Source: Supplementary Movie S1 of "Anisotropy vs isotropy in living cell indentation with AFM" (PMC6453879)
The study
The authors combine an atomic force microscope (AFM) with a spinning disk confocal microscope. They press a spherical probe onto living adherent cells while imaging them, to see how the membrane and actin cytoskeleton deform locally and whether the usual modelling assumptions about that deformation hold.

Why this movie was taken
It is a single-plane recording of untreated NIH 3T3 mouse fibroblasts during indentation by a 5 µm diameter bead on an AFM cantilever, lowered from above the cell. Left panel: F-actin (SiR-actin). Right panel: plasma membrane (CellMask) in the same field. Many of these cells carry perinuclear actin cap fibers, which are apical stress fibers running over the nucleus. The focal plane is fixed, so material moving up or down can leave focus. The bead position is not marked in the two frames seen. For this protocol the stated piezo speed is 50 nm/s. The printed clock runs from 00:00 to 00:57 (apparently min:s), 38 frames, so about 1.5 s apart. Scale bar 10 µm.

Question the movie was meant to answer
How do the F-actin and the plasma membrane in this plane change, if at all, while the bead indents the cell, and what is the shape of any deformed region?

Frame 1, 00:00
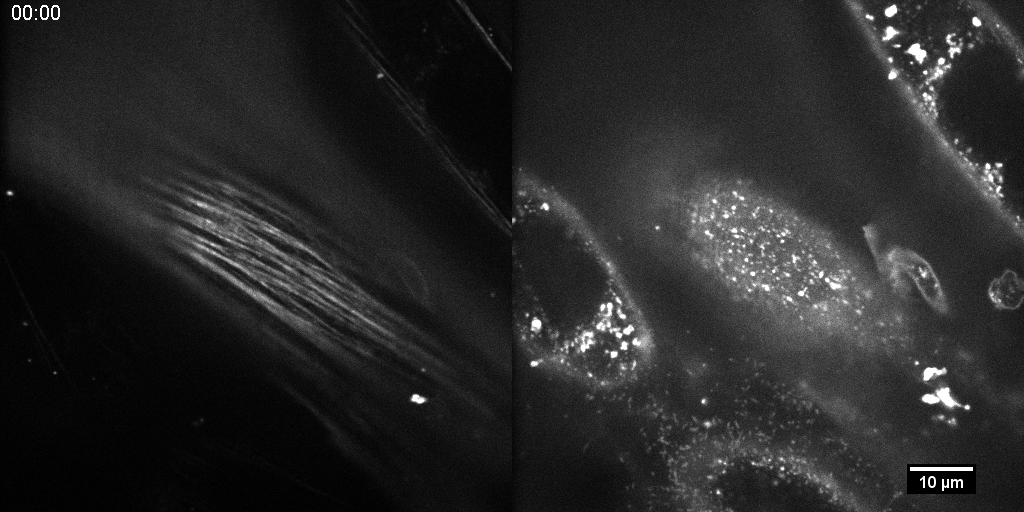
The system is the top of an adherent fibroblast: a plasma membrane over a thin actin cortex, with contractile bundles of actin and myosin II arching over the nucleus. In other work, these perinuclear cap fibers end at focal adhesions and connect to the nuclear envelope through LINC complexes, so their tension flattens and aligns the nucleus. The bead will test whether a local push is resisted equally in all directions, giving a round dent, or whether tensed parallel fibers spread it along their axis.

At the start, the central cell carries an ordered cap. SiR-actin shows closely packed, nearly parallel fibers along the cell's long axis, sharp in the middle and blurring where they probably slope down out of this plane. CellMask over the same region shows an oval, diffusely stained patch with many puncta, so the plane grazes the apical surface; the puncta could be small membrane folds or endocytosed dye in vesicles just beneath. Neighbouring cells are instead cut through their bodies, with vesicles crowding around dark, probably nuclear, areas.

Neither fibers nor membrane show a clear gap or dent, so I read this as the cell before appreciable indentation, although light bead contact cannot be excluded.

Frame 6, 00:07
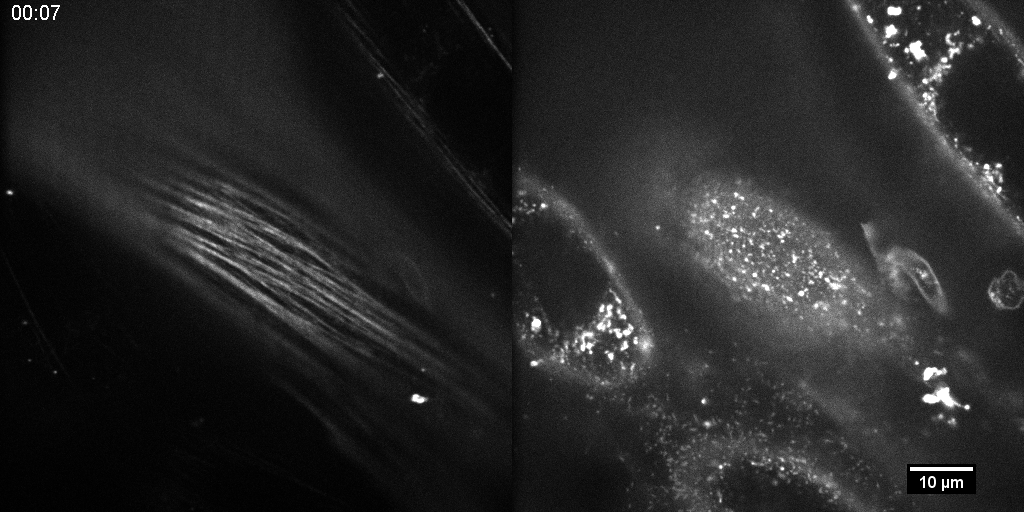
The actin cap is holding its shape: the SiR-actin fibers keep their spacing, direction and sharpness, and the CellMask patch above them keeps its oval outline, with no gap or dent. Most of its puncta also keep their arrangement, so the apical surface is not being visibly stretched or pushed aside. At 50 nm/s the piezo would travel only about 0.35 µm in this time, if it was moving throughout, and part of that could go into closing the gap or bending the cantilever. The bead is therefore probably still approaching or only lightly touching, though a shallow dent could be missed in this plane.

What does move is ordinary traffic. In the neighbouring cell, the crowded vesicles beside the dark, probably nuclear, area shuffle by small steps, probably through motor transport and cytoplasmic jostling. This gives a baseline: scattered vesicle motion alone should not be read as a response to the bead.

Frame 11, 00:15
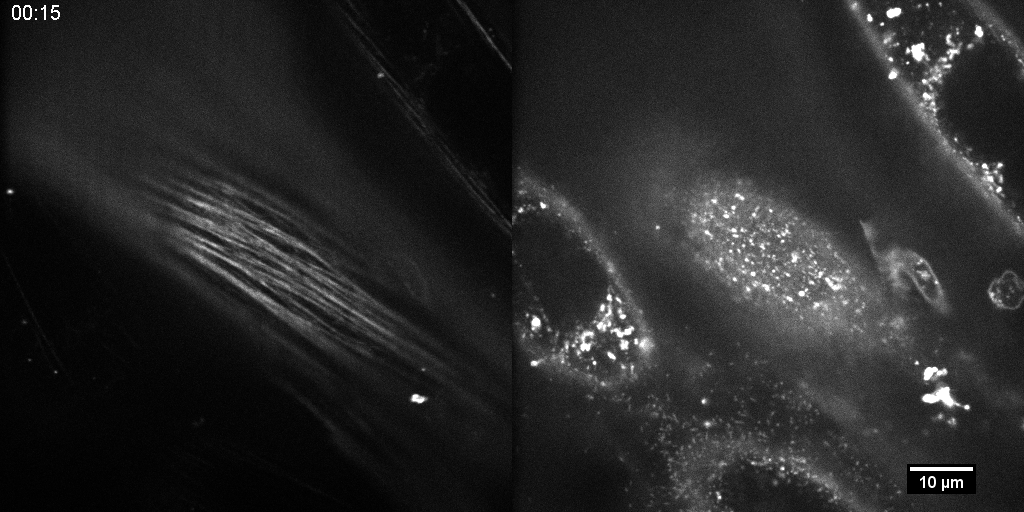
The actin cap still shows no clear response to the bead. Its SiR-actin fibers keep their course and spacing without bending apart or dropping out of focus, and the CellMask patch keeps its oval outline, with no dark spot opening among its puncta. Fifteen seconds at 50 nm/s gives at most about 0.75 µm of piezo travel. If half of that became indentation, simple elastic contact with this bead would span only about 2 µm, a few fiber spacings. Either contact is still slight, or the tensed cap and cortex are yielding too little to leave this plane; the frames cannot separate these.

The neighbour's perinuclear vesicles keep rearranging in small, uncoordinated steps, while the cap's puncta mostly hold their positions. The cap's surface is therefore not visibly flowing or being dragged sideways, which fits puncta tied to the cortex or confined just beneath it.

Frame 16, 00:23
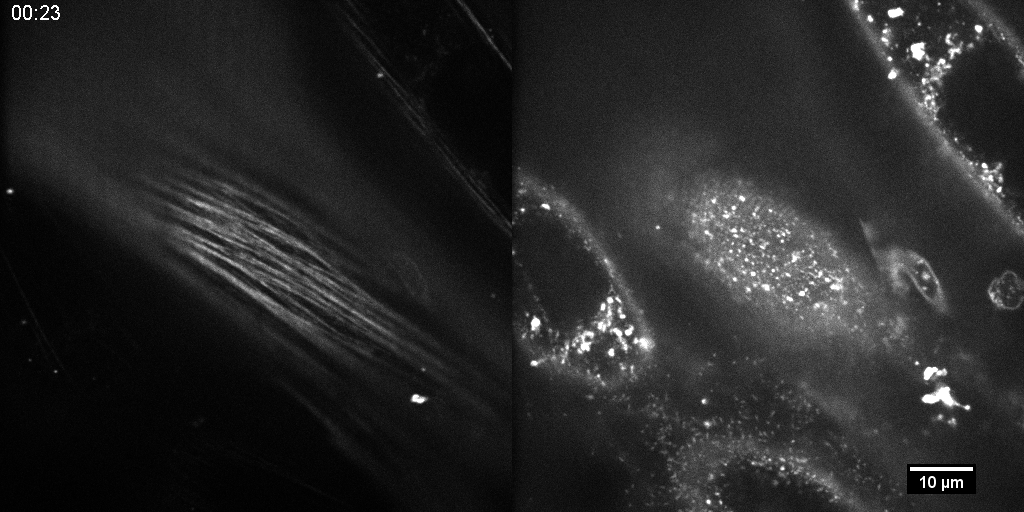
The actin cap keeps its layout, but the bead may be just reaching it. From about 00:20 to 00:23, CellMask and SiR-actin both brighten slightly at the same spot in the middle of the central cell, by roughly 5-10%. A shared rise in both layers is unlikely to be flicker or vesicle traffic; the bead is probably beginning to press apical membrane and cortex from just above into this plane, before any dent forms. Elsewhere the fibers keep their course and spacing, and most larger puncta hold their arrangement, so the load has not parted fibers or carried membrane out of focus. Piezo travel is at most about 1.15 µm by now, much of it probably spent closing the gap.

In other work, stress fibers exchange their proteins over seconds to minutes while keeping their overall layout, so a gap opening within seconds would point to mechanical displacement before slow remodelling. The neighbouring cell's perinuclear vesicles continue their small, uncoordinated steps, so its transport looks unchanged, and nothing suggests that the cells are being dragged together.

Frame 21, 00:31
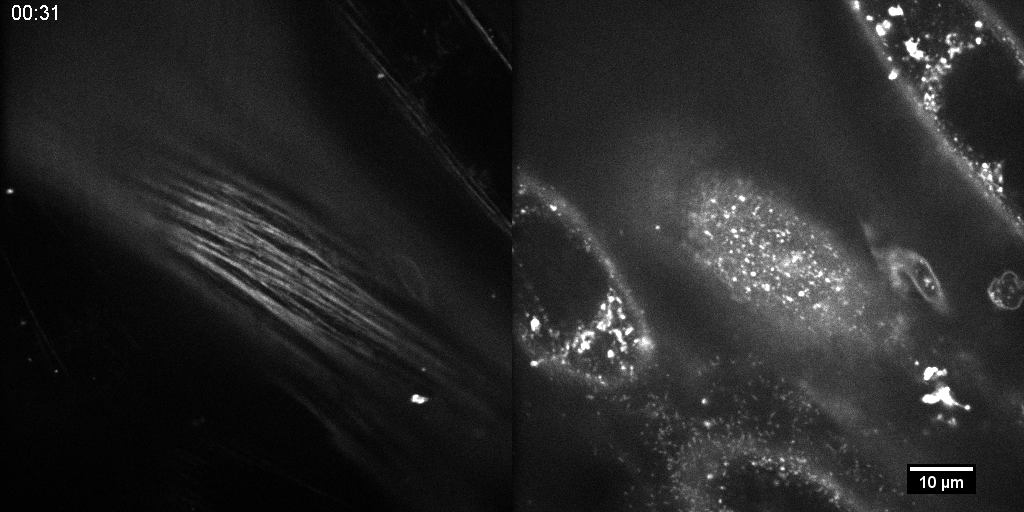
The bead has now made contact, and both layers respond at one spot in the middle of the central cell. CellMask brightens there from about 00:24, reaching 30-40% above its starting level by 00:31, and SiR-actin rises about 15% over a few micrometres at the same place. The bead is probably pressing membrane and actin that arched just above this plane down into it, so more of both falls in focus. A focus shift should not favour one spot, and vesicles alone would not raise F-actin.

The cap is already yielding along its fibers. From about 00:26-00:29, SiR-actin dims on both sides of the contact along the fiber axis, by about 10% at 00:31 beyond bleaching, while the flanks keep their level. Tensed fibers loaded in the middle probably sink over long stretches, like pressed cables, so parts lying in this plane leave focus before the crest does. No fiber breaks or moves aside. The membrane haze is also longer along the fibers than across them, about 6 by 4 µm at half its height, although the cell's elongated crest could contribute. Most puncta away from the contact hold their positions.

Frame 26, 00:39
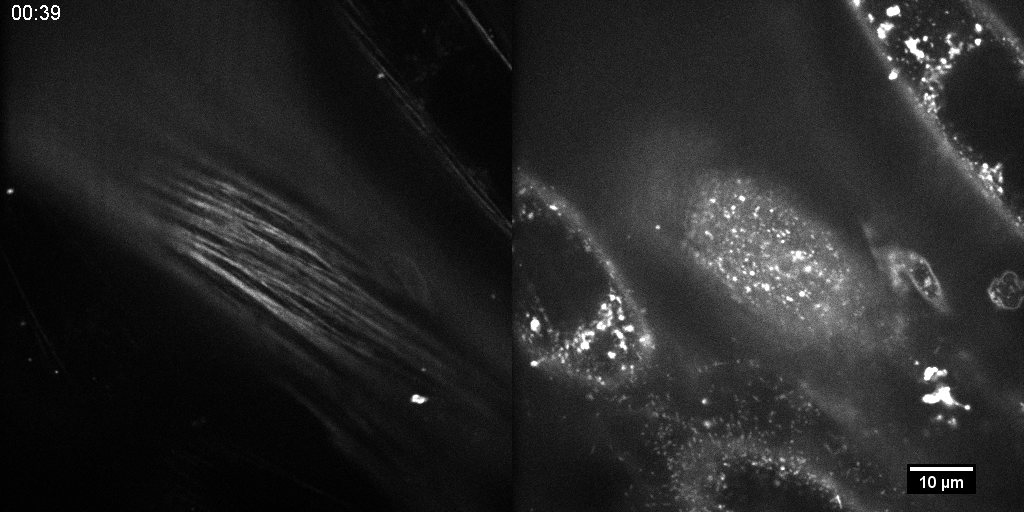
The actin cap is being pushed down along its central fibers. SiR-actin in the middle stops brightening, returns to its starting level by about 00:35 and lies about 14% below it at 00:39, while the same fibers toward both ends have lost about 18% and 26%, beyond bleaching. The flanks instead gain about 10-15%. Actin disassembly or drift would not readily give loss along one band with gain on both sides. The bead is probably lowering long stretches of tensed fiber together, and displaced cell contents or tilting of the cap may lift the flanks into this plane. No fiber visibly breaks or is pushed sideways.

The membrane follows the same pattern. The CellMask haze peaks at about 00:32, then hollows at its core by 00:37-00:39 while a brighter surround remains, as expected when a bead first brings membrane into the plane and then carries its lowest part through it. The apical stain also dims by 10-13% toward both ends of the fibers and brightens on the flanks. A large punctum beside the core brightens progressively from about 00:32 to 00:37. The deformation is therefore already elongated along the fibers in both layers. Piezo travel is at most about 1.95 µm, and only about 0.8 µm since the first sign of contact.

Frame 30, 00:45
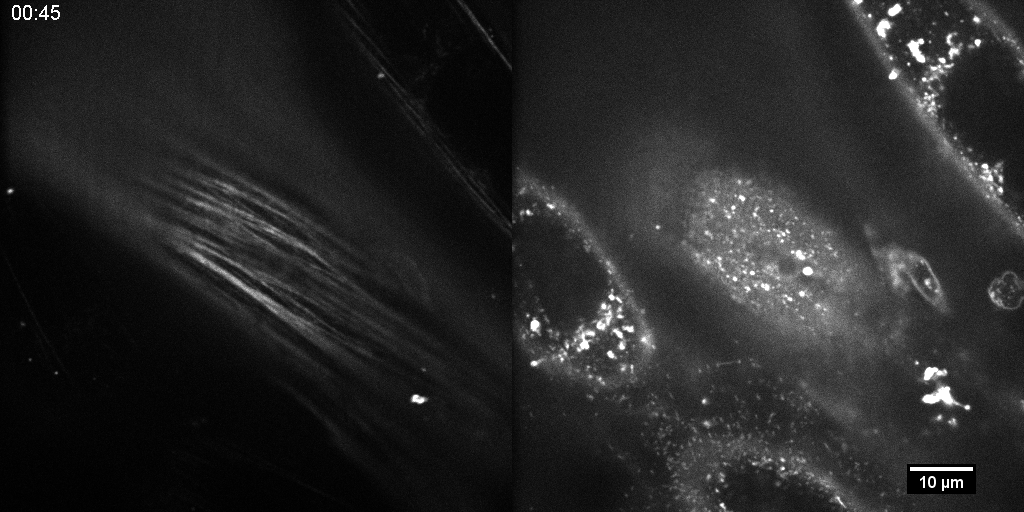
The bead is now carrying apical membrane through this plane, and the deformation is anisotropic in both layers. In CellMask the hollow at the contact is distinct by 00:40-00:42 and deepens through 00:45 as a roughly round dark spot about 2-2.5 µm wide, what a 5 µm sphere would cut if it reached about 0.3 µm below this plane. Around that core the response is not round: membrane stain falls by about 15-25% in lobes along the fiber axis, while it rises by about 10-25% on both flanks, so the in-focus patch shortens along the fibers and widens across them.

SiR-actin shows the same shape more strongly. The central fibers have dimmed by nearly 40% at the contact, beyond bleaching, and the loss is roughly 40 µm long by 5 µm wide at half its depth, while the flank bundles brighten by about 15-30%. Tensed fibers under the bead probably sink together over their length and take the overlying membrane with them, while displaced cytoplasm or nucleus may raise the flanks. A dye-free vacuole would not produce this shared pattern. The large bright punctum stays beside the dent. Puncta outside the contact mostly hold their positions, so the surface moves mainly up or down, with little visible sideways dragging.

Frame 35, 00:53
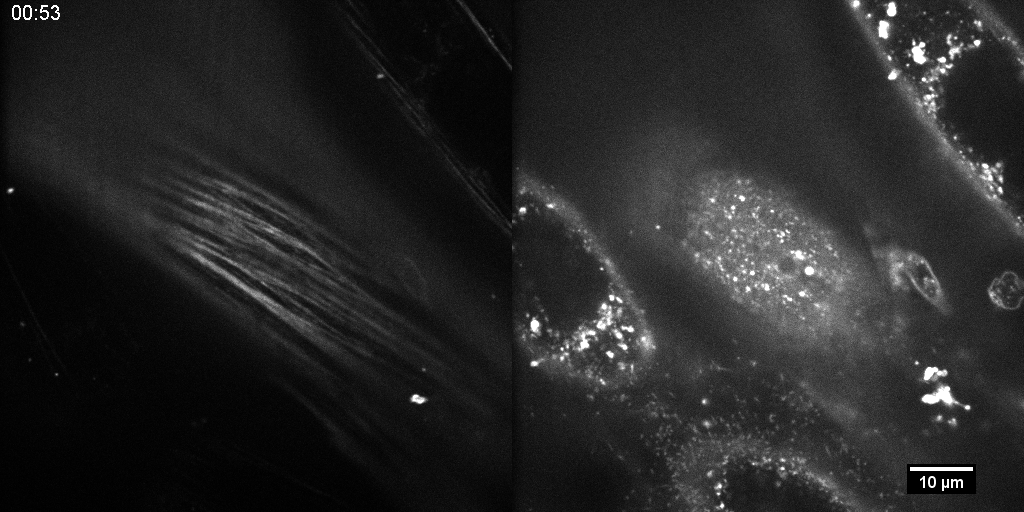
Indentation reaches its maximum at about 00:46-00:48 and then reverses: the cell surface is already rising by 00:53. The round CellMask core widens to about 2.5-2.9 µm and is darkest at 00:46-00:48, then shrinks to about 2.2 µm by 00:53 while its stain recovers. SiR-actin at the contact falls to about 40% below its start at 00:46, then regains part of that loss, lying about 25% below at 00:53. The dimmed lobes toward both ends of the fibers and the brightened flanks fade back together, so the same elongated pattern is relaxing in both layers.

This coordinated reversal probably marks the bead being withdrawn, although no force or bead signal is shown here. The cell passes back through the states of loading in reverse order and at nearly the same pace, with actin at 00:53 closely matching 00:42. That symmetry fits a largely elastic cap, with little visible lag over these seconds, and argues against a drifting vacuole. At its peak, the membrane patch was about 2 µm wider across the fibers than at the start and shorter along them. Puncta away from the contact mostly stay in place.

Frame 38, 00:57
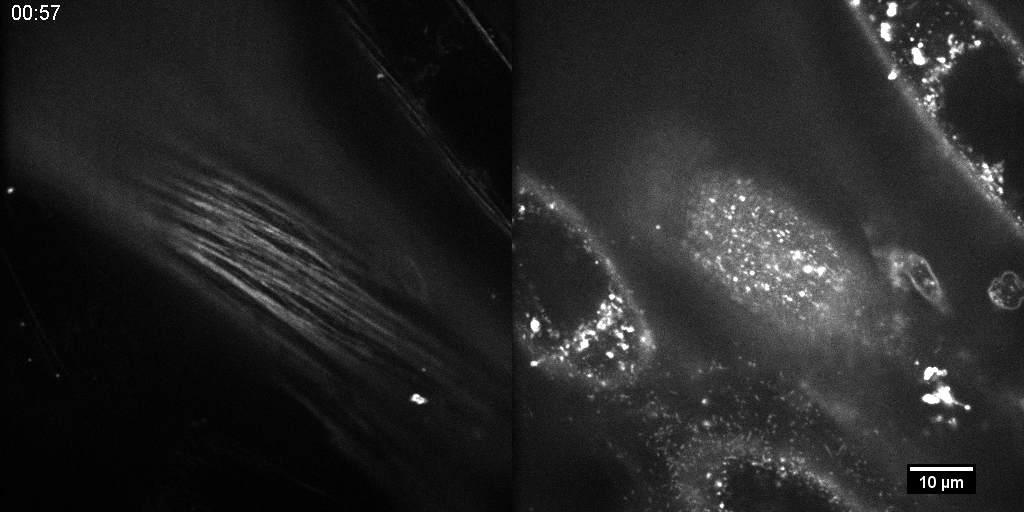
The cap and membrane continue their rise, but the cell has not fully recovered when the movie ends. The round CellMask core narrows from about 2 µm at 00:54 to about 1.5 µm at 00:56 and has filled by 00:57, where a bright haze returns, still about 20% above the starting level. That is the haze seen before the hollow opened, now passed in reverse, so the membrane at the contact is probably still pressed near this plane rather than free of the bead.

SiR-actin at the contact is nearly back to its starting level after allowance for bleaching, but the same fibers toward the two ends remain about 16% and 23% dimmer and one flank about 12% brighter. Both layers therefore resemble their state at about 00:37-00:39, still deformed along the fibers. The fibers run unbroken through the contact. The closing dent is the late part of roughly 10 s of unloading since about 00:47, which at 50 nm/s would be about 0.5 µm of piezo travel, enough for the dent's estimated depth. This fits elastic recovery paced by the retreating bead rather than a sudden spring back. A second punctum beside the large one returns to about its earlier brightness, probably as that membrane comes back into focus.

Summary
A fibroblast's apical surface works as a composite: a flexible membrane on a thin cortex, over contractile actin fibers that arch above the nucleus. In other work, these cap fibers connect to the nuclear envelope and carry more tension than basal stress fibers (PMC5730574). Until about 00:20 the central cell showed no clear response. From about 00:20-00:24, membrane and F-actin brightened together at one central spot, probably the bead pressing the crest of the cap down into this plane. By 00:29-00:31, central fibers were already dimming toward both ends; the contact itself followed after about 00:35. The membrane haze hollowed into a roughly round dark core by 00:40-00:42, while the flanks brightened in both stains. Deformation peaked at about 00:46-00:48, when actin at the contact had dimmed by about 40% beyond bleaching. Both layers then retraced the loading sequence at nearly the same pace. At 00:57 the core had filled, but the pattern still resembled 00:37-00:39, so recovery was incomplete when the movie ended. The near symmetry suggests a largely elastic response, probably paced by bead withdrawal.

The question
Both layers deform, and both do so anisotropically. SiR-actin is lost in a band about 40 µm long and 5 µm wide at half its depth around 00:45-00:48, aligned with the fibers, while the flanks gain signal. CellMask dims along the fiber axis too, brightens on both flanks, and its in-focus patch widens across the fibers from about 18 to 20 µm while shortening along them. Only the small core is roughly round, about 2-3 µm wide, as expected where membrane follows the tip of a sphere. Probably the tensed fibers under the bead sink over long stretches and carry the membrane with them. The paper's companion membrane movie of MDA-MB-231 cells, which its authors describe as isotropic, shows the same order of haze, hollow, haze and recovery, supporting the bead as the cause. One plane and no bead marker or force record still prevent a firm depth; part of the elongation may come from the cell's own elongated crest.

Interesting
A CellMask punctum beside the dent brightens from about 00:32 to 00:37 and stays bright to the end. A neighboring site flashes at 00:46 alone, then returns only to about its starting brightness by 00:57. Membrane may be folding or being internalized near the load, or a vesicle may have been pressed into focus. The lasting brightening is clear, its cause uncertain. Z-stacks with caveolin or clathrin markers, repeated over several indentations, could distinguish these.

The flanks brighten in both stains as the center sinks, by up to about 30% in actin on one side, then fade together during recovery. The cap may bulge sideways as cytoplasm or nucleus is displaced, or neighboring fibers may change height as they share load. I am confident of the change, less of its cause. Fast volumetric imaging, with and without myosin inhibition or laser cutting of single fibers, would test these.

A neighboring cell carries many short, rod-like CellMask structures, unlike the central cell's rounder puncta. They could be microvilli, membrane tubules or mitochondria taking up dye; I am unsure which. Ezrin and mitochondrial markers would identify them and show whether surface-membrane reserves differ between cells with and without a cap.

